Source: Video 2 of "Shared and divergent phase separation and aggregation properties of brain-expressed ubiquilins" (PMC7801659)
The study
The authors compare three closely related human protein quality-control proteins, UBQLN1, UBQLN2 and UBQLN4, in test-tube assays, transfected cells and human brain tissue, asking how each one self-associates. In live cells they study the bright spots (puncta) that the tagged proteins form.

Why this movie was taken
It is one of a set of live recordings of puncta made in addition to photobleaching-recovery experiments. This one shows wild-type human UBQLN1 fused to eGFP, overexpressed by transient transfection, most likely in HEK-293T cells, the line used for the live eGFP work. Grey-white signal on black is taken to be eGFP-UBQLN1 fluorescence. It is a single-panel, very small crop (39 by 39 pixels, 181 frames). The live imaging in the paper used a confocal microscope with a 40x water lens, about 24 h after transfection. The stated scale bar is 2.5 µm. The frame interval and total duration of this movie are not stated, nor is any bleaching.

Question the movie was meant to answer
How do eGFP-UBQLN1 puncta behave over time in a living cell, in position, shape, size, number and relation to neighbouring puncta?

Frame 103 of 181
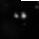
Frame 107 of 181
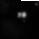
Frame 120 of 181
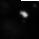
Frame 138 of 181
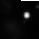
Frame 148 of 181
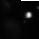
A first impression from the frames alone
Joined body bends like a hinge, and a lobe re-emerges after a single peak had formed. Seen: after a smooth single-peaked stage around frame 116 (earlier note) and a straight tilted rod at 119, the body bends at 120. At 124 it is a hook: a bright head elongated across the direction of a dimmer side lobe, with the bridge unbroken. By 129 it is compact again. Inference: two parts appear to have pivoted about a junction, so the single peak was not completed coalescence. An elastic neck, a shared membrane or filament tether, or arrested fusion could do this. Motion during the scan could exaggerate the bend but does not easily explain a lobe seen on two successive frames.

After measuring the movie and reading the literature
Touching protein droplets show two lobes again
In one recording, two touching droplets of the protein UBQLN1 blurred into what looked like one body, showed two lobes again for five frames, and only then became one round spot.

The boldest claim that I keep concerns one event: two UBQLN1 puncta that looked merged had not become one droplet. Re-emergence of two lobes after a single-body stage occurs in 2 of the 5 fusion movies examined, is ambiguous in one and absent in two. Its cause is untested.

First, what came out against me or cannot be run. I had favoured a rigid pair tipping in depth. Such tipping should usually dim the total light by about 9-17% with a typical optical section; it fell 1.4%, and the lobe did not dim. Only a thick optical section rescues that reading. At frames 118-119 one rod fits about as well as two spots, so complete but temporary merger there is not excluded. The bend is barely above the shape noise of a lone punctum. No membrane or filament marker, depth stack or frame interval exists, so tether, neck and rate cannot be tested.

What is seen. The puncta touch near 107, form a dumbbell, look compact at 116-117 and rod-like at 118-119. A dim lobe is then visible on all five frames 121-125, fades over 126-129, and the body is round from 130. The lobe's share of the light is 0.33 before contact and 0.29 on return, with total light unchanged, so it is most simply the original left punctum. Centre spacing goes from 4.0 to 3.4 to 5.0 px before collapse. Lone puncta never mimic this: 0 of 180 control fits reach a gain of 1.5, against 2.7 at 116 and 7.3 at 124.

What is inferred. A soft, loosely touching or incompletely merged pair moving mainly in the image plane fits best (about 0.55). Rigid tipping is about 0.2, and merger followed by partial re-separation about 0.15.

Other movies. In Video 1, also UBQLN1, a nearly round body at 14-17 becomes two-lobed at 23-24, though near saturation. Video 6 is confounded by dimming. Videos 3 and 7 join without re-emergence. Videos 4 and 5 were not opened. One event per movie cannot separate the ubiquilins.

Known work. The source labels the movie fusion; its text passages, Figures 3 and 5 and supplement text show no course of shape. The nearest opened papers report non-simple relaxation in purified droplets (PMC8514506) and fusion and division of cellular granules (PMC10088059). What remains new is one described case, weakly repeated. A merged-looking spot near the resolution limit does not prove fusion.

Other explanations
1. Rigid unmerged pair tipping in depth (about 0.2). This was my first preference; the test I then ran came out mostly against it. If a 5 px pair tips to 3.4 px, total light should fall 9-17% for an axial width of 0.8-1.0 µm at 0.10-0.14 µm per px with a centred pair (up to 25% in the worst case, 4-8% at 1.5 µm), and an off-centre lobe should dim to 0.32-0.85. Measured total was 5863 against 5949, down 1.4%, and the lobe was not dimmer (2291 against 1707). A thick optical section could still permit it; the true axial width is unknown.
2. True merger by 118-119, then stretching or partial re-separation (about 0.15). For: rod fits at 118-119; 5.0 px exceeds the 4.0 px contact spacing. Against: gain 2.7 at 116 and unchanged lobe share on return.
3. Membrane or filament tether as the cause: compatible with the above, no marker, untested (about 0.05).
4. Third passing punctum (under 0.03): total light flat, no arrival or exit.
5. Scan, compression or motion distortion (under 0.05 for the lobe; larger for the hook): 0 of 180 lone-punctum fits give the gain, though one lone punctum reached aspect ratio 1.97 at frame 77.

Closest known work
PMC7801659 (source, opened in passages): the same event labelled fusion; left as new is only its frame-by-frame course.
PMC8514506 (opened, passages; nearest in physics): fusion of purified condensates is governed by shear relaxation, so rounding need not follow simple viscous flow. Differs: optical-tweezer droplets, other proteins, no lobe re-emergence found in the passages.
PMC10088059 (opened, passages; nearest in cells): P-bodies and stress granules fuse and divide, with ER tubules marking division sites. Differs: other granules, ER marker present.
PMC7946874 (opened, passages): viscous nuclear Hes condensates with fusion limited by DNA. Differs: compartment and tether.
PMC10933299 (opened, passages): GFP-UBQLN2 granule fluidity and irregular shape; no fusion time course found in those passages.
PMC11788481, PMC7360371 (search abstracts only): models of kinetically arrested droplets.
New here: one described UBQLN1 case, with a weaker second in Video 1.

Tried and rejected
Depth tipping of a rigid pair: calculated, mostly against; demoted from first choice. Third punctum: rejected by flat total light. Single-punctum shape noise as the source of the lobe: rejected, 0 of 180. Hinge angle: not claimed, head elongation barely exceeds shape noise. Duplicates: none. Saturation: 222 of 255 at frame 124, but 250-254 in three of frames 126-129. Comparison between ubiquilins: dropped, too few events. Times in seconds: not available.

